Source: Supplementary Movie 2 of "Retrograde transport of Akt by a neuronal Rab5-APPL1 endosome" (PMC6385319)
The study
The authors grow primary mouse hippocampal neurons in microfluidic chambers, with axons extending along microgrooves towards BDNF-loaded agarose, express fluorescent proteins by lentivirus, and track labelled endosomes in living axons at day 15 in vitro by spinning-disc microscopy (100x objective, 37 °C, 2-4 frames per second).

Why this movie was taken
Soluble marker protein in the axon cytoplasm makes endosomes hard to see. Supplementary Movies 1 and 2 are cited for image processing: de-noising (BFBD), then subtraction of the estimated background ("frog-eye filter"), leaving the changing part of the signal. This appears to be the filtered version, so steady signal may be suppressed. The single grey channel is probably mCherry-APPL1 (an adaptor protein on a class of early endosomes), but the caption does not say; GFP-Akt1 is possible. One panel; the side of the cell body is not stated. Printed clock 0 to 4 min 25.59 s; scale bar 5 µm. Many file frames may be duplicates.

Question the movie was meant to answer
After background removal, can individual labelled structures be followed in the axon, and do they move, in which direction, how far and how continuously?

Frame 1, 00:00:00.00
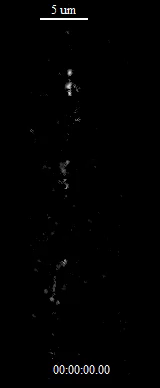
The axon is a long, thin cable whose distal end lies far from the nucleus, so it relies on moving carriers to bring signals home. BDNF binding to TrkB at the axon drives uptake of the receptor into endosomes, and early ones can carry Rab5 or the adaptor APPL1, which binds Rab5 and Akt and so may link endocytosis to local signalling. In axons generally, microtubules lie plus-end outward: dynein hauls cargo toward the cell body, kinesins carry it outward, and opposing motors or tethering make cargo pause or reverse. The experiment asks which of these behaviours the labelled endosomes, probably mCherry-APPL1-positive, show.

At this first moment the axon holds label in discrete places along one narrow line about 35 µm long. Two or three compact, strong puncta sit within about 2.5 µm near one end, probably endosomes or small clusters, each close to the resolution limit, so their true size is unknown. Two weaker, ragged groups farther along lie partly beside the shaft, so they are probably neighbouring structures or residual fluctuation more than cargo in transit; the scattered specks off the line are probably noise. The filter suppresses steady signal, and the unfiltered companion movie of this axon shows several stationary spots in the gaps. One frame cannot show motion, and without the cell-body side, direction cannot be called retrograde or anterograde.

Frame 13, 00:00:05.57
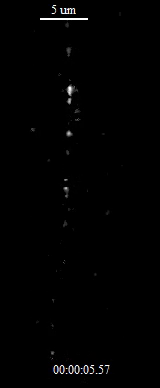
The axon is moving labelled carriers in both directions, at speeds that need motors rather than diffusion. The lead punctum of the bright cluster barely shifts for about 2 s, then runs roughly 1.5 µm in under 3 s (about 0.5 µm/s) toward its neighbours and slows on reaching them. A fainter punctum behind it makes a similar run the same way. From about 2 s a third, beyond the cluster, travels some 2.9 µm the opposite way, toward the cluster, at about 0.9 µm/s.

Such speeds fit dynein and kinesin on microtubules, so both motor types are probably active here, although two closely bundled axons could look the same. The crowded puncta could be passing, docking or exchanging places; their overlap does not show fusion, and identities there are uncertain. The farthest ragged group, largely beside the shaft, mostly breaks up within 2 s, favouring residual fluctuation over stable endosomes. Retrograde and anterograde still cannot be assigned.

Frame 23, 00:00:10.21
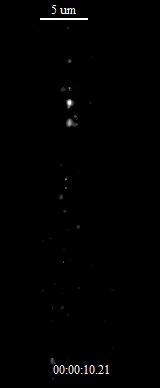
The axon's carriers alternate runs with pauses, and close contact does not lock them together. The brightest punctum holds nearly still for about 1 s, then runs roughly 1 µm in 1.4 s onto its smaller neighbour. They overlap briefly, then two spots separate: the brighter stays near the meeting point while the dimmer runs on in the same direction. This argues against lasting fusion there, although an exchange of identity during overlap cannot be excluded.

The oncoming third carrier had nearly stopped for about 3 s; it now resumes in its original direction, covering almost 1 µm in 1.4 s. By 10.21 s it and the departing carrier form one blurred spot, again possibly just passing or docking.

Pausing and resuming without reversal fits motors that stall, detach or meet an obstacle, then re-engage, but brief tethering would look similar. The midway group keeps its position while flickering and weakening, so it may be tethered endosomes or filter residue.

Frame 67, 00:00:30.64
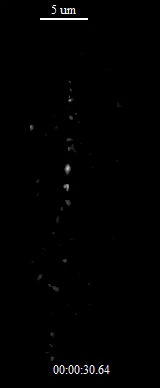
The axon completes a head-on crossing, then carries most of its clear cargo one way, away from the crowded end. From the blurred spot at 10.2 s two carriers emerge: the oncoming one goes on about 1.2 µm toward the crowded end and halts, while the other continues away. Passing on neighbouring tracks is the simplest reading, though exchange of identity is possible.

The stronger of the two leading carriers shifts about 0.5 µm, holds still for roughly 6.5 s, then sets off after 20 s: about 1.4 µm in 3 s, 3.4 µm in the next 3.7 s (0.9 µm/s), then slowing to about 0.4 µm/s. The carrier ahead covers some 6.5 µm by 27 s, pausing nearly 4 s on the way, then halts at the midway group, where the unfiltered companion movie shows a bright stationary spot throughout.

Because one carrier waits while its neighbour moves, each probably engages motors on its own rather than drifting with the axon. The shared direction suggests one motor type is winning, dynein if the cell body lies that way. A faint spot farther along stays put but lies about 0.8 µm beside the shaft, so it is probably a neighbouring structure rather than tethered cargo in this axon's path.

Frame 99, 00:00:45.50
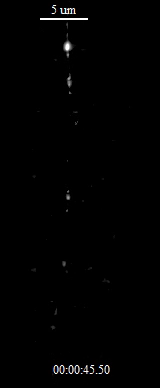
The axon keeps sending cargo the same way, and a new, stronger carrier now enters from the formerly crowded end. First seen at about 40 s, it covers 1.6 µm in 2.8 s, then 2.1 µm in 2.3 s, speeding up from about 0.6 to 0.9 µm/s. That again fits motor-driven transport, with motors engaging more fully or drag easing. Its brightness may mean more label or several clustered endosomes.

Ahead of it, the trailing carrier slows and catches the halted one by about 35 s. The joined spot creeps, then moves on to about 1.2 µm beyond the meeting point by 43 s and stops. By 45.5 s a weaker spot remains about half a micrometre behind it, where the unfiltered companion movie also gains a new stationary spot. The pair has therefore probably separated, one member parking and the other going on, although which is which cannot be told. This argues against lasting fusion.

A dimmer carrier in between also runs nearly 3 µm the same way between 28 and 41 s. The cell-body side remains unknown.

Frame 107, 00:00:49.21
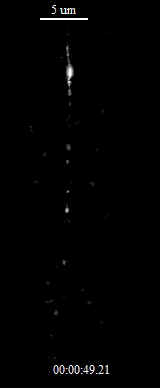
The axon's strong carrier keeps running the same way, but in steps. It covers about 0.9 µm in 1.9 s, all but stops for half a second, then makes roughly 1.7 µm in 1.4 s (1.2 µm/s), its fastest stretch so far. A stop then sprint without reversal fits motors stalling at an obstacle and re-engaging, or more motors joining. It ends against a ragged group that includes a punctum that has long kept its place, probably a parked endosome; docking or passing cannot yet be told apart.

Behind the carrier, a thin beaded line lengthens as it advances. Its beads lie where the carrier slowed, and signal there had already appeared several seconds before the carrier arrived. That is better explained by residue of time-averaged processing than by a membrane tubule or small trailing endosomes.

The onward-moving spot midway, which had stopped, moves about 1.4 µm within 2 s and halts again. Whatever held it was therefore temporary, weakening lasting tethering.

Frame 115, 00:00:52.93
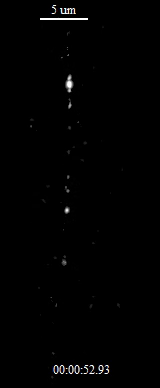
The axon's strong carrier has hit a stretch where it mostly stalls, covering only about 1.3 µm in 3.7 s. It runs about 0.5 µm in the first half second, slows, then nearly stops for about 1 s with a backward shift too small to count as a reversal. It then resumes, making about 0.4 µm in the last half second. A small punctum just ahead holds its place throughout, and had done so well before the carrier came, so it is probably a stationary endosome. Stalling beside it fits motors slowed by crowding or brief tethering; spontaneous motor detachment would look similar.

As the carrier resumes, a smaller spot appears behind it. The carrier may have been a cluster leaving a member behind, but splitting or filter residue is possible.

The thin line breaks within about 1.5 s into fixed beads at the places where the carrier had slowed, rather than following it, which favours processing residue over a towed tubule. The spot midway stays parked, so each cargo's pausing still looks local.

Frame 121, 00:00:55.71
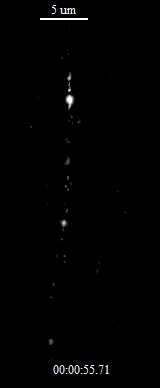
The axon's strong carrier breaks out of its stall and passes the place of the small punctum that sat just ahead of it. It stays put for about 1 s, then speeds up from roughly 0.6 to 1.2 µm/s, covering 1.6 µm. The stationary punctum does not clearly survive: its place nearly empties, while the next fixed spot, about 0.8 µm ahead, stays strong as the carrier goes by. The parked endosome may have been picked up, or moved along and dropped there. A separate spot stays fixed behind the carrier, either left by it or parked there before. Acceleration fits drag easing or more motors engaging.

The spot midway moves again, about 1.3 µm the same way between 54 and 56 s, dimming and stretching before compacting as it stops; motion blur could explain that.

At the far end a faint spot moves the opposite way, about 1.6 µm in 1.4 s, slowing as it goes. If it is one endosome, two-way traffic is still present.

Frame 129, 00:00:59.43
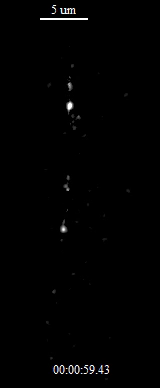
The axon is running two-way traffic: a faint carrier at the far end travels opposite to the strong carrier, strengthening the earlier tentative evidence. It hardly moves for half a second, then covers about 4 to 4.5 µm in under 3 s (roughly 1 to 2 µm/s), too fast and directed for diffusion. It dims on reaching a faint fixed group, so whether it passed, docked or faded is unclear. Opposing motors on one microtubule array are the likely cause, though a second axon remains possible.

The strong carrier advances about 0.5 µm, then stops for some 2 s. No long-parked endosome is evident exactly there, so motor detachment or tethering to something unlabelled is as likely as crowding.

Behind it, a weaker carrier that had held still sets off the same way at about 58 s. It covers some 0.8 µm toward a parked spot while the strong one stays put, so the two are not moving as one.

The spot midway also makes a short step, about 0.6 µm, blurring before it compacts. Pausing remains local to each cargo.

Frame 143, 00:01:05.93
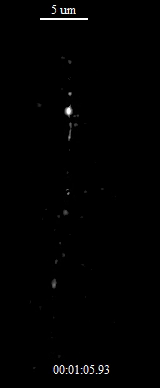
The axon sends two carriers past each other, its clearest two-way traffic yet. A faint carrier from the far end runs about 2.3 µm in 1.4 s (1.6 µm/s) toward the spot midway, which is creeping the other way. They overlap near 62.7 s, and within 1 s two spots separate. One continues about 2.5 µm in the oncoming carrier's direction, then slows and fades. The other follows the midway spot's direction, speeding from roughly 0.7 to nearly 2 µm/s, for about 5.6 µm in all.

Passing on neighbouring microtubules under opposing motors is the simplest reading. Both carriers reversing, or exchanging a member, cannot be excluded. The midway spot's long run further weakens lasting tethering.

The strong carrier, meanwhile, creeps only 0.3 µm in 5.5 s, then makes another 0.3 µm in the last second, probably as its restraint eases. Faint beaded signal lies along the stretch just ahead of it. Similar signal preceded it by several seconds at earlier stops, so this is more likely residue of time-averaged processing than parked endosomes.

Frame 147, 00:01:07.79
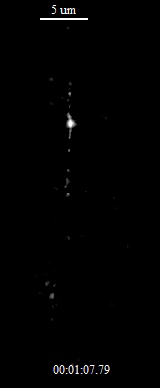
The axon releases its strong carrier from the long stall, while a faint carrier runs toward it from ahead. The strong carrier speeds up step by step from about 0.5 to 0.9 µm/s, covering some 1.3 µm. This gradual release again fits drag easing or more motors engaging. The thin signal it moves onto and the short tail behind it are both probably processing residue, so they say little about fixed endosomes or stretched membrane.

The faint carrier, perhaps the one that slowed after the recent crossing, covers about 3.2 µm in 1.9 s. It slows briefly at a fixed spot, overlaps it, then moves on, leaving a spot there. That spot had been parked since about 42 s, so passing without lasting docking is the simplest reading, and stationary endosomes can slow traffic without capturing it.

The midway spot's long run ends: after about 1.3 µm more it stops for the last half second. Opposite-direction transport now looks firmer, though which direction is retrograde remains unknown.

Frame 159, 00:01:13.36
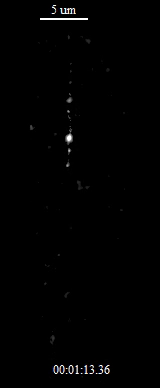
The axon lets a fast, faint carrier pass its strong one head-on. The faint carrier closes in, overlaps it near 9.6 to 10.6 s past the minute and emerges behind it within 1 s, covering roughly 10 µm in about 5 s (2 µm/s), unevenly. Its drawn-out shape is probably motion blur at that speed. Beyond the strong carrier it passes a parked spot with little or no pause and runs on toward the entry end. The parked spot remains, so passing is again the simplest reading.

The strong carrier is not reversed or pulled along. It was already slowing, from about 0.7 to 0.2-0.3 µm/s, and is almost stationary after 71.5 s. This favours passing on separate tracks. No long-parked endosome is evident at this stall, so tethering to something unlabelled, a microtubule end or motor detachment is as plausible as crowding.

The midway spot sets off again, making about 2.3 µm in 1.9 s and continuing to another faint spot, where its identity becomes uncertain.

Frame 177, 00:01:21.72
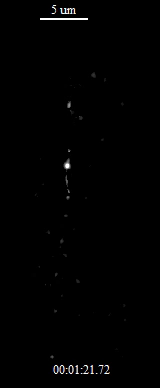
The axon's strong carrier restarts and advances in two steps with stalls between. It covers about 0.9 µm in 1.4 s (0.7 µm/s), slows, and nearly stops until about 77.5 s. It then makes roughly 1.4 µm in 2.8 s and stops again for at least the last second or so. Fainter signal marks both sites before and after its visits. The first site was empty until several seconds before it came, as processing residue would look, so no parked endosome need be there. The second holds a faint spot present long before, so crowding or shared tethering remains possible at that one. The thin line ahead is probably residue as well.

The fast, faint carrier that had just passed it runs on toward the entry end at about 2 µm/s until about 74 s, so opposite traffic extends into the strong carrier's wake.

The weaker spot behind creeps only about 0.5 µm, so it is not keeping pace. The midway spot can no longer be followed confidently.

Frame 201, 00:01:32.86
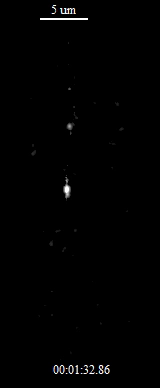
The axon's strong carrier leaves the second stall site but does not regain its earlier speed. It stays parked until at least 23.6 s past the minute, advances about 1.5 µm by 27.3 s (roughly 0.4 µm/s), then creeps at 0.15-0.2 µm/s, making only about 2.5 µm in 11 s, with no visible reversal. The slow phase comes as it reaches the stretch where earlier carriers also halted or slowed, and where the unfiltered companion movie shows the brightest stationary spot on the shaft with a second parked just beyond. This fits motors working against crowding or repeated brief tethering, though fewer engaged motors could also explain it. Later the signal just ahead shifts with the carrier; being pushed along, or a fixed spot reappearing, are both possible.

A small spot remains where the carrier had stalled and fades over the next 5 s. Because residue lingers in this way at every stop, it need not be an endosome left behind.

Well behind, a weaker spot ends about 2.2 µm farther along the same way, but fades and stretches midway, so it may be a different endosome. No opposite run is clear.

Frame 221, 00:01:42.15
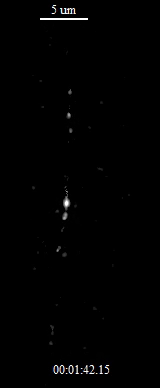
The axon's strong carrier is working out of its slow stretch, and a dimmer companion just ahead leaves it first. The strong carrier creeps only about 0.35 µm in 4.6 s (under 0.1 µm/s), then quickens to roughly 0.2 and finally 0.35 µm/s, about 1.4 µm in all. While it is almost parked, the signal at its leading edge draws away, reaching nearly 1 µm/s between 36.1 and 37.5 s past the minute, and halts about 2 µm ahead.

The dimmer cargo was therefore not simply being pushed; it probably has its own motors. Its thin link and drawn-out shape could mean a membrane tubule pulling off the carrier, but an endosome leaving from beside it, blurred by motion, is equally possible. As it stops, the strong carrier closes to about 1.3 µm.

Behind, three weaker spots mostly keep their places, fitting parked endosomes. A faint streak far ahead appears in one view only, so its direction is unknown.

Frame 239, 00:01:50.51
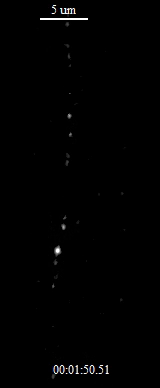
The axon's strong carrier breaks free of its slow stretch, overtakes the dimmer companion that left it earlier, then stalls again. It runs at about 0.6 to 0.8 µm/s as it passes the companion and 1.1-1.2 µm/s beyond it, nearly 5 µm in 5.6 s. From about 47.7 s past the minute it is almost motionless. This again fits drag easing or more motors engaging once a crowded stretch is cleared.

The companion holds its place while overtaken, and a spot stays there behind the carrier. This favours a separate endosome over a tubule still attached to the carrier. By 49 s a second spot lies about 0.9 µm ahead of it and is stronger. It appears as the carrier goes by, so it may have been left by the carrier or split from the companion.

Faint signal marked the stall site for several seconds before the carrier arrived, but such signal precedes it at most stops, so residue of time-averaged processing explains much of it. A parked endosome, tethering or motor detachment all remain possible. Weaker spots well behind mostly stay put; no opposite run is clear.

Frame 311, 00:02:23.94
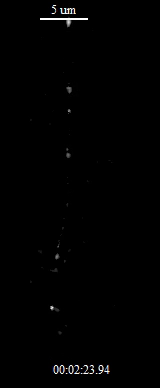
The axon carries cargo both ways while its strong carrier is mostly parked. Of the two dim spots behind the strong carrier, probably including the former companion, one leaves toward the entry end at about 2 min 2 s. It covers some 5 µm in 8 s (0.6 µm/s), creeps for about 9 s, then runs 1.5 µm more to touch a parked spot by 2 min 22 s. The other shifts roughly 3 µm the strong carrier's way. Neighbours leaving in opposite directions means opposing motors act on adjacent endosomes, although the two overlap just before, so which went which way is uncertain.

The strong carrier gains about 3.7 µm by 1 min 56 s, creeps under 0.5 µm over the next 11 s, then advances about 1.9 µm by 2 min 12 s and stops. At that site its signal weakens by 2 min 18 s, but the unfiltered companion movie shows it still there at full strength, so the filter is suppressing a parked carrier.

Near the entry end a dim carrier runs in, covers some 4 µm by 2 min 3 s and, after a pause, reaches a parked spot about 2 µm farther on; brighter cargo follows, so supply continues.

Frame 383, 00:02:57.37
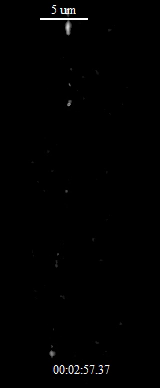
The axon sends a faint carrier the length of the field against its strong carrier, its longest opposite run yet. It appears near the strong carrier at about 2 min 35 s and travels some 27 µm in 22 s (1.2 µm/s on average, about 2 µm/s at best), reaching the entry-end cargo as the interval ends. It slows for about 3 s beside the brightest stationary spot and briefly at another parked spot, then goes on, so parked endosomes or whatever holds them may slow traffic without capturing it.

Earlier, the carrier that touched a parked spot leaves it by 2 min 27 s, moving about 1 µm back the way it came. The parked spot stays, so a true reversal is the simplest reading.

The strong carrier advances nearly 5 µm in 33 s (about 0.14 µm/s on average), gaining roughly 2.3 µm between 2 min 30 s and 2 min 41 s, parking for about 6 s, then covering another 2.2 µm without visible reversal. Pauses, more than weak motors, set its slow average.

A bright, elongated signal appears at the entry end by 2 min 57 s: fresh cargo, or several endosomes close together.

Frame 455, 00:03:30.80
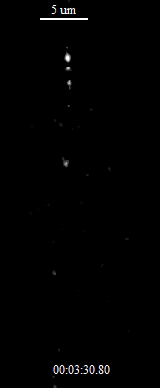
The axon's entry-end cargo separates into two carriers, both once part of one elongated signal. That signal holds nearly still, then gains about 1.5 µm by 3 min 14 s. Within the next 1 to 2 s the brighter front part draws away at about 1 µm/s or more and stops some 2.4 µm ahead, leaving the smaller part in place. Two endosomes travelling together, one engaging its motors, is the simplest reading; fission would look the same, but arrival from behind would not.

The leader weakens where it stops, as expected if the filter suppresses a parked carrier. The trailing carrier closes in by about 1.4 µm in 11 s, suggesting local crowding or tethering.

Ahead of them another punctum moves the opposite way, about 2.1 µm between 3 min 2 s and 3 min 8 s with a pause of some 3 s, and then stays with a spot parked there. A dimmer carrier steps the other way, roughly 4.5 µm in 24 s, so traffic is still two-way.

Far ahead, the long-followed carrier creeps under 1 µm more and is lost near the field's edge after about 3 min 10 s.

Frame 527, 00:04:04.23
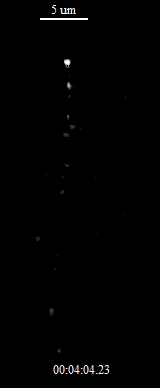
The axon's entry-end cargo bunches up, and a carrier that runs out ahead of it reverses. The strong trailing carrier creeps about 0.7 µm onto the weaker punctum ahead and overlaps it by 3 min 42 s. The joined signal gains only about 0.3 µm more, then shifts back roughly 0.5 µm after 3 min 53 s. This gradual shift has little of a motor run about it; tethering, opposing motors or one member fading inside an unresolved cluster are all plausible.

The punctum that had held still ahead advances about 2.5 µm by 3 min 55 s, then turns and travels some 2.2 µm back by 4 min 4 s (about 0.3 µm/s), nearly to where it started. It can be followed throughout, so this is reversal rather than a new carrier. In other work, vesicles carrying both dynein and kinesin reverse without any regulator (PMC10662051), so a switch between bound motors is plausible. As it turns, a dimmer spot beside it goes on about 0.8 µm the original way, so the two endosomes respond separately.

A dim carrier also enters and parks at the entry end, and a faint spot farther along stays within about 0.4 µm, fitting a tethered endosome.

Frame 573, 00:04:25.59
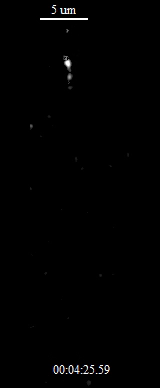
The axon still runs fast traffic the opposite way while its strong cargo stays held near the entry end. A faint carrier starts far ahead at 4 min 4 s and reaches within about 2 µm of the entry-end puncta by 4 min 18 s, some 22 µm at about 1.5 µm/s with a slower stretch midway. It is lost for a moment there, but both parts lie on one path. Transport has therefore not stopped; the axon's label has roughly halved in the unfiltered companion movie, so bleaching explains at least part of the dimmer traffic.

The bright cluster drifts back about 0.7 µm between 4 min 8 s and 4 min 19 s, then regains it, stretching forward as it goes. The weaker punctum ahead holds, then shifts back some 0.5 µm by 4 min 22 s, leaving the two about 1.4 µm apart instead of 2.4 µm. Their different timing argues against drift of the whole axon. Opposing motors pulling on partly tethered endosomes would fit, but changing membership of an unresolved cluster could also shift its centre.

Overall, individual carriers can be followed: runs at 0.5–2 µm/s, long local pauses, brighter cargo mostly one way and faint, fast cargo the other. Which direction is retrograde remains unknown.

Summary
The axon relies on motors running along microtubules to carry endosomes between its far end and the cell body. Here the labelled endosomes, probably APPL1-positive, alternate directed runs with pauses and move both ways throughout. In the first 13 s two carriers cross head-on and separate. From about 20 s most bright cargo moves away from the entry end. A strong carrier enters at about 40 s and covers roughly 19 µm between 49 s and 1 min 50 s (about 0.3 µm/s on average), sprinting at up to 1.2 µm/s between stalls, then slows to about 0.15 µm/s, mostly parked. Against it run faint carriers: one passes two others head-on at 54–75 s, one leaves at 2 min 2 s, one covers about 27 µm at 2 min 35–57 s, and one about 22 µm at 4 min 4–18 s. Near the entry end, cargo separates at 3 min 14 s, bunches up again, and one punctum runs out and reverses at about 3 min 55 s. Opposing motors, crowding and tethering are the likely causes, inferred from motion alone.

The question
The movie answers it well for motion. Individual structures can be followed: the strong carrier remains recognisable from about 42 s to 3 min, always advancing the same way, with directed but discontinuous motion. Faint carriers can be followed the opposite way across most of the field. The unfiltered companion movie shows the same axon with a bright shaft and several steady spots; the filter hides most of these, so faint moving cargo stands out, but it also dims parked carriers that are still present. One caution follows: faint signal appears at places on the strong carrier's path up to about 8 s before it arrives and lingers about as long afterwards, in both movies. Processing that averages over time would produce this, so many beads and spots beside it are probably not endosomes. Retrograde and anterograde cannot be assigned without the cell-body side; a later paper describes this study as finding APPL1 moving both ways along axons (PMC8373263).

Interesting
First, the faint opposite carriers reached about 2 µm/s, faster than the strong carrier's best runs, and passed bright cargo without dragging it. They may be smaller or use different motors. Confidence is moderate for the speed difference, low for its cause. Known chamber orientation, Rab5 co-labelling and acute dynein or kinesin inhibition would help.

Second, at least four carriers halted or slowed at one stretch midway, which holds the brightest lasting spot on the shaft (about 27 s, 35 s, 1 min 33 s and 2 min 42 s). One carrier apparently parked beside it at about 42 s, and that place was empty again after the strong carrier passed. Parked endosomes may slow or be released by passing traffic there. Other stalls showed no clear excess near long-lived spots, so crowding is not a general explanation; microtubule ends can also stop axonal vesicles (PMC7873188). Confidence is low to moderate. Raw images with microtubule-end and actin markers would test this.

Third, reversals are direct but few: a punctum turned back at about 3 min 55 s, while the entry-end cluster shifted back and forth by about 0.7 µm after 4 min 8 s. Opposing motors on one endosome could do this, as could changing membership in the cluster. Confidence is moderate for the first, low for the second. Faster super-resolution imaging with photoactivated label could separate them.

